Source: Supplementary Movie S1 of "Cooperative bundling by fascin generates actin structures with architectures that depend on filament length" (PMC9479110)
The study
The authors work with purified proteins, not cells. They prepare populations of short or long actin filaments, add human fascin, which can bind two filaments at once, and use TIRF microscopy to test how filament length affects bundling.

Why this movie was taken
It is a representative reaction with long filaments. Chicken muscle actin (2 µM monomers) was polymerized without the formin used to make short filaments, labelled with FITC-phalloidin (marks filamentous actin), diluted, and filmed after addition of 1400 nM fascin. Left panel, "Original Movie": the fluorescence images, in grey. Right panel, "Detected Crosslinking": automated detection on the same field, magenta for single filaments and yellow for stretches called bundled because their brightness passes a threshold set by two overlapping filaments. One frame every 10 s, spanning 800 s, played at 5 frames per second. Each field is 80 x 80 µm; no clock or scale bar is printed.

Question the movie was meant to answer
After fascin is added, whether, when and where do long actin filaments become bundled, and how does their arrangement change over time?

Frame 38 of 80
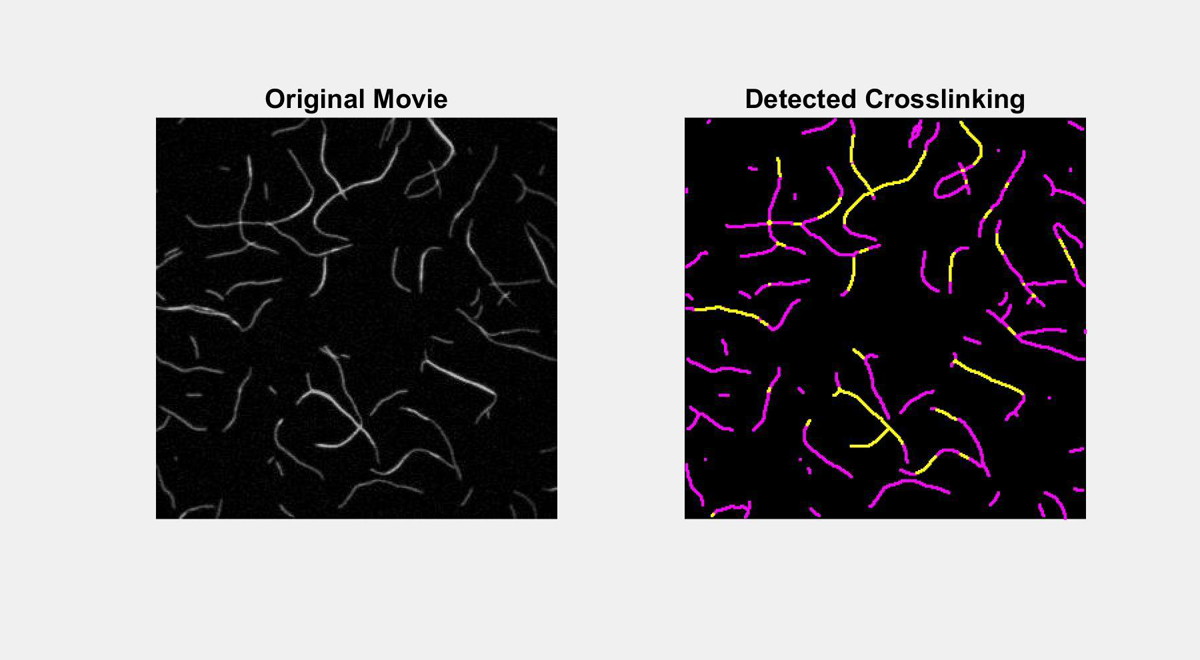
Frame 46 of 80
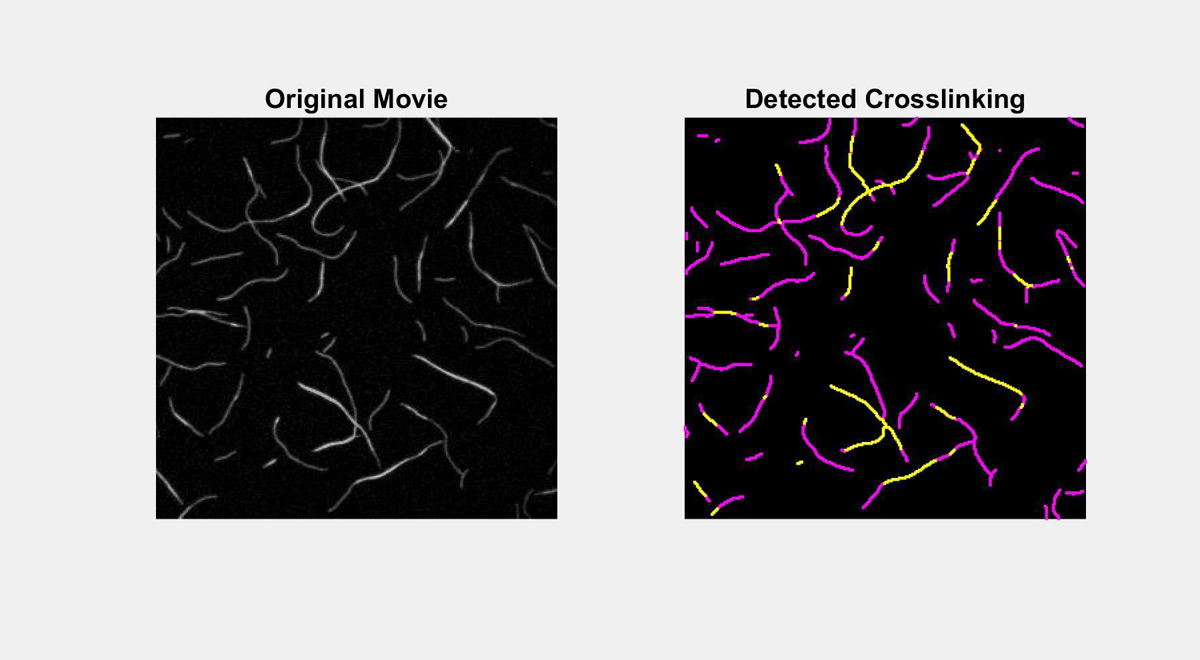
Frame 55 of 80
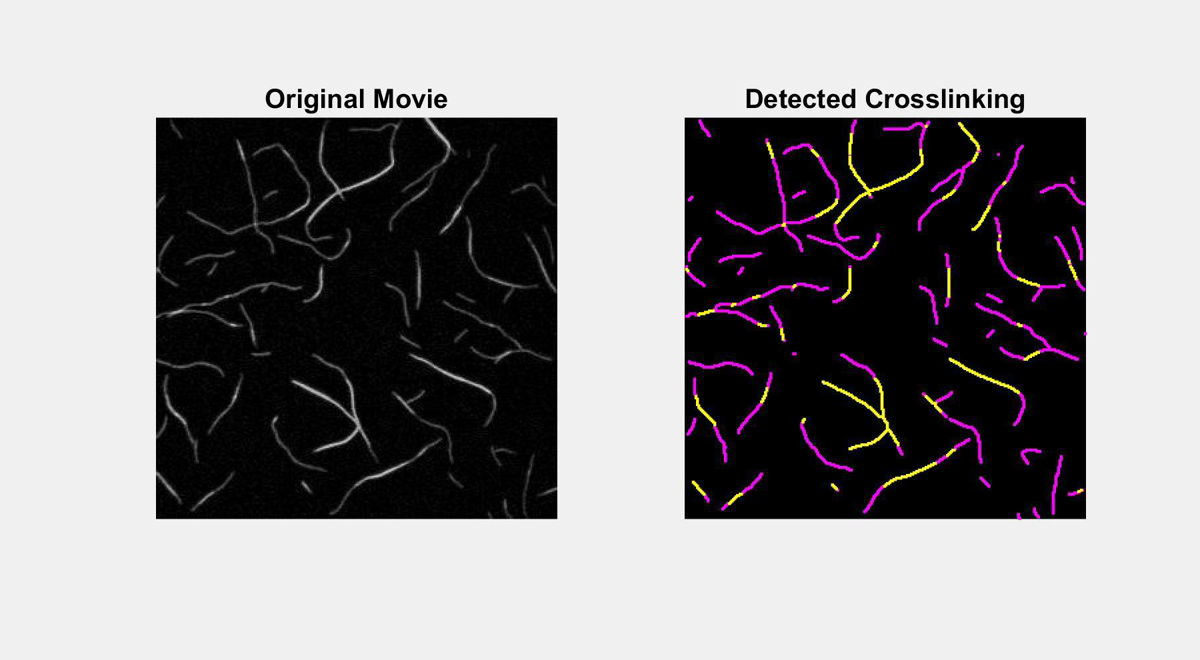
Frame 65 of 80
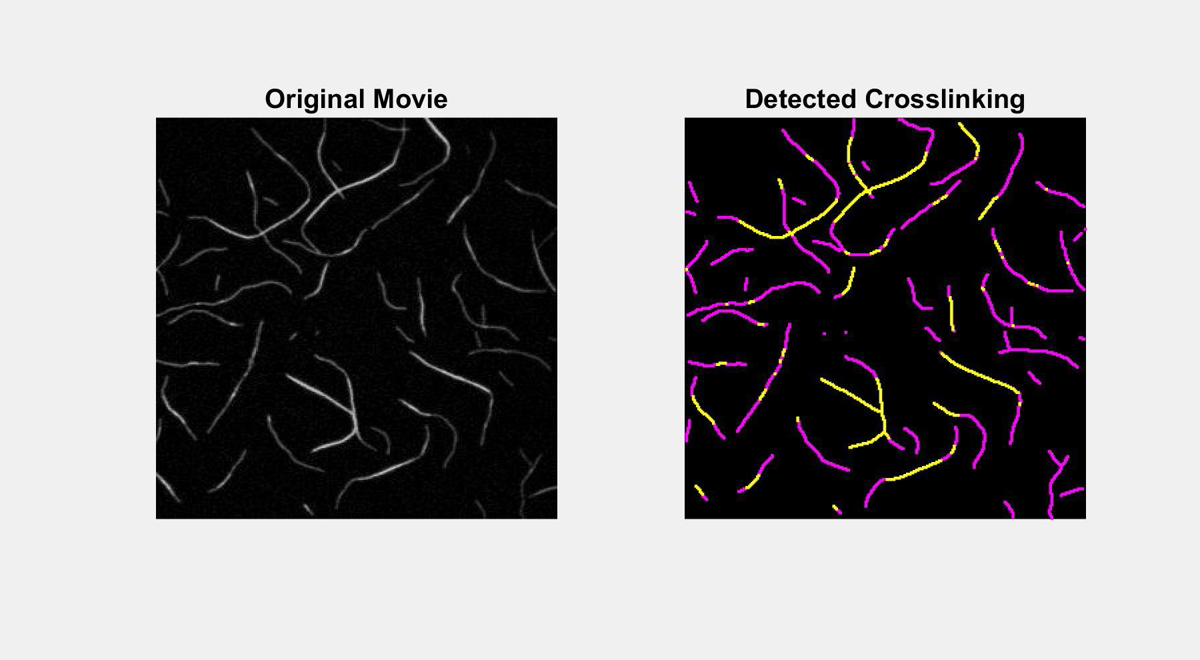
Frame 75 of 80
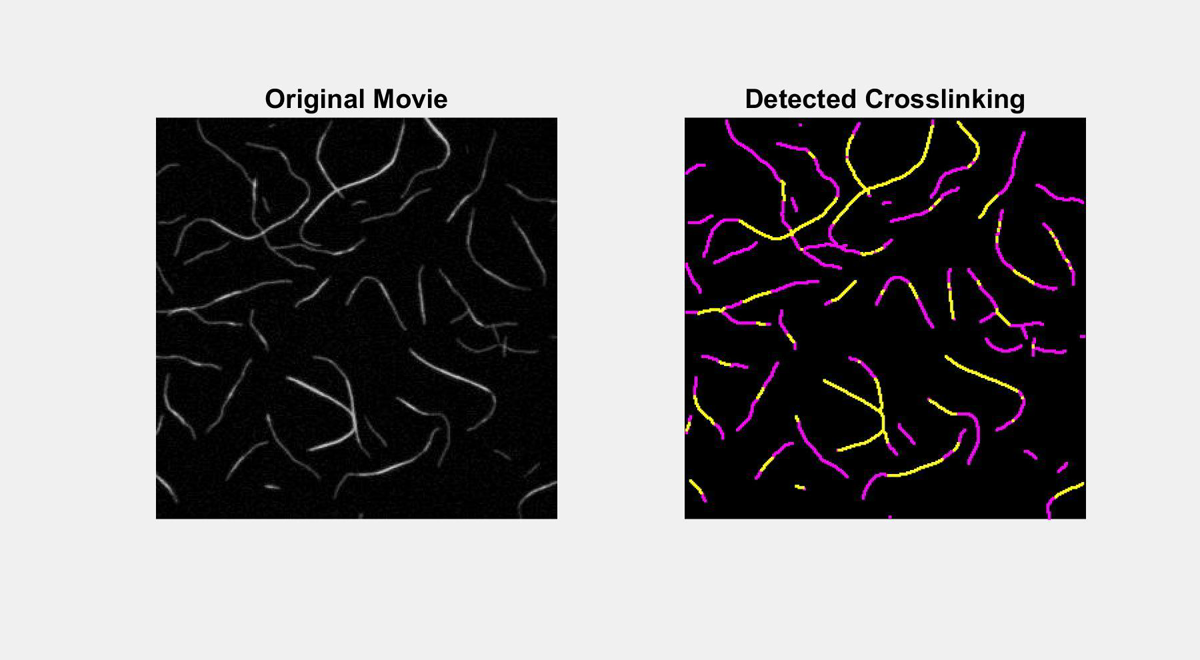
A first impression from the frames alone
A stable Y with all three arms paired poses a polarity puzzle. From about frame 37 to the end all three arms are called bundled and the node hardly moves. The simplest construction is three filaments, each running through two arms and pairing with each of the others. Following arrow directions around such a node shows that all three arms cannot be parallel: at least one must be antiparallel. So either fascin tolerates an antiparallel arm, or the node holds more filaments or filament ends (for example a filament terminating at the fork). Such frustration could also explain why the node stops moving and the network does not collapse into one bundle. The topology is inference, since individual filaments cannot be traced through the node.

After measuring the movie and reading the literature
Actin "Y" is a crossing of filament ends
In the one junction traced in detail, three paired arms of actin looked as if they must break the rule that fascin joins filaments pointing the same way, but they were built from at least five separate filaments with ends near the node, so the rule need not be broken; which way the filaments actually point was not tested.

What cannot be tested comes first: the filaments carry no polarity mark, and their paths inside the blurred node are not resolved. What can be tested is whether the node must contain an antiparallel arm.

The first reader saw correctly that a junction with three bundled arms forms near the top of the field around frames 33-37 and lasts. It is found in 6 of 6 sampled frames from 36 to 80, each arm has about twice the light of a single filament (1.6-2.0 at frames 34-45), and the node shifts 0.86 µm over frames 37-80. A short fourth arm was missed: it is present in 13 of 13 samples from frame 36 to 72.

The puzzle assumes three filaments, each running through two arms. That closed cycle would force an antiparallel arm. In this one node the movie shows another construction. One long filament, A, runs from lower left to upper right. At frames 29-31 its lower-left part is already double and its right part is double beyond a fork, in 3 of 3 frames, while the two filaments of the future upper arm are separate singles. These cross A, and at frame 32 both show tips on the far side. They pair at frame 33 and zip away from the node. The left double stretch reaches the crossing by frames 29-30, the right one by 33-34. At least five filaments therefore take part, which meets the first reader's own refutation test. That the left and right partners end at the node is inferred.

Some measurements are less tidy. Ratios sit below two. The later stub looks like one filament, not two. The upper arm pairs in the same interval in which the right arm zips in, so that step could not be tested on it.

Stillness does not establish frustration: of nine other bundled components, four moved as little and five moved more. The cause of arrest is untested.

The other such node in the movie, by eye, also arises from several filaments with a projecting end, but later reorganises. The short-filament movie has none in 7 sampled frames, a weak control.

The source paper pictures what appears to be this node to 1300 s in Figure 5A and reports branched bundles and 95% stable connections between non-elongating filaments. It does not trace filaments through a node in the passages and figures seen.

One event remains: a filament paired with the upper and right arms at frame 49 has moved to the lower-left and right arms at frame 50 and stays. The new route is also straighter, so polarity rejection is only a possibility. Two-colour or polarity-marked filaments would decide.

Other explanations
(a) Three filaments each running through two arms, forcing an antiparallel arm: about 3%. The 2/2/2 intensities alone would fit it; the prior doubling of L and R and the V tips past the node speak against it.
(b) Five or more filaments, with B or the L partner also passing through: about 20%. Not excluded optically; does not close a cycle, because V's far ends leave as a stub.
(c) An arm that happens to be antiparallel: cannot tell; nothing in the movie requires it. The source paper cites a parallel preference for fascin.
(d) Yellow from chance overlap: rejected for arms that stay at about twice single intensity over 40 frames.
(e) Frustration arrests the node: untested, and not needed. Over frames 40-80 the Y component's median nearest-skeleton displacement is 0.4 µm. Of 9 other bundled components (lower Y excluded), 4 moved 0.4 µm or less, including the unbranched lower-right bundle (0.0), but 5 moved more (0.45-2.61 µm). The lower Y reads 0.2 and singles 0.76 µm. So stillness is not unique to branched nodes, though both nodes are among the quieter structures. The measure underestimates motion. Methylcellulose (0.5%), bundle size and surface contact are ordinary, untested causes.

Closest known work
Nearest opened: PMC9479110, the source. Same: this node pictured, stable branched connections at wide angles, fascin's parallel preference cited to Courson & Rock 2010. Left as new: only the filament-by-filament assembly of this one node, and one arm-switching event.
PMC4364982 (opened, passages): filaments and small bundles zip; networks have nodes defined as junctions of links. Differs: Mg2+, PEG or filamin; no filament count or polarity at nodes found.
PMC6341221 (opened, passages): crossover junctions in CaMKII-actin networks; singles and bundles not distinguished.
PMC12086090 (opened, passages): fascin bundles of uniform polarity by cryo-ET, with splaying, interweaving, coalescence; no live nodes in the passages read.
PMC10949937 (opened, passages): fascin bundles parallel in vitro; no nodes in the passages read.
PMC8319318 (abstract only): anillin slides filaments to maximise overlap; resembles the inferred sliding of the L partner.
PMC8271738 (abstract only): braid defects in bundles, theory.
Courson & Rock 2010 was not found by search and not read.

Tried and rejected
Intensity counts alone: 2/2/2 cannot separate three through filaments from end-terminated pairs, so tracing was needed. Node stillness as evidence of frustration: mixed, 4 of 9 other components as still and 5 of 9 more mobile. Stub as a skeleton spur: rejected, it is in the raw panel and continuous with V1's tip seen before the node formed. Display saturation: panel maximum 204 or less in sampled frames. Video2 as negative control: weak. Lower Y as a stable second example: not upheld to the end, its all-yellow junction near (357, 428) is absent at frames 70 and 80, when one lies near (350, 410). One script failed partway and was rerun. Manual path intensities use hand-chosen endpoints, and filament identity between 10 s frames was followed by eye.

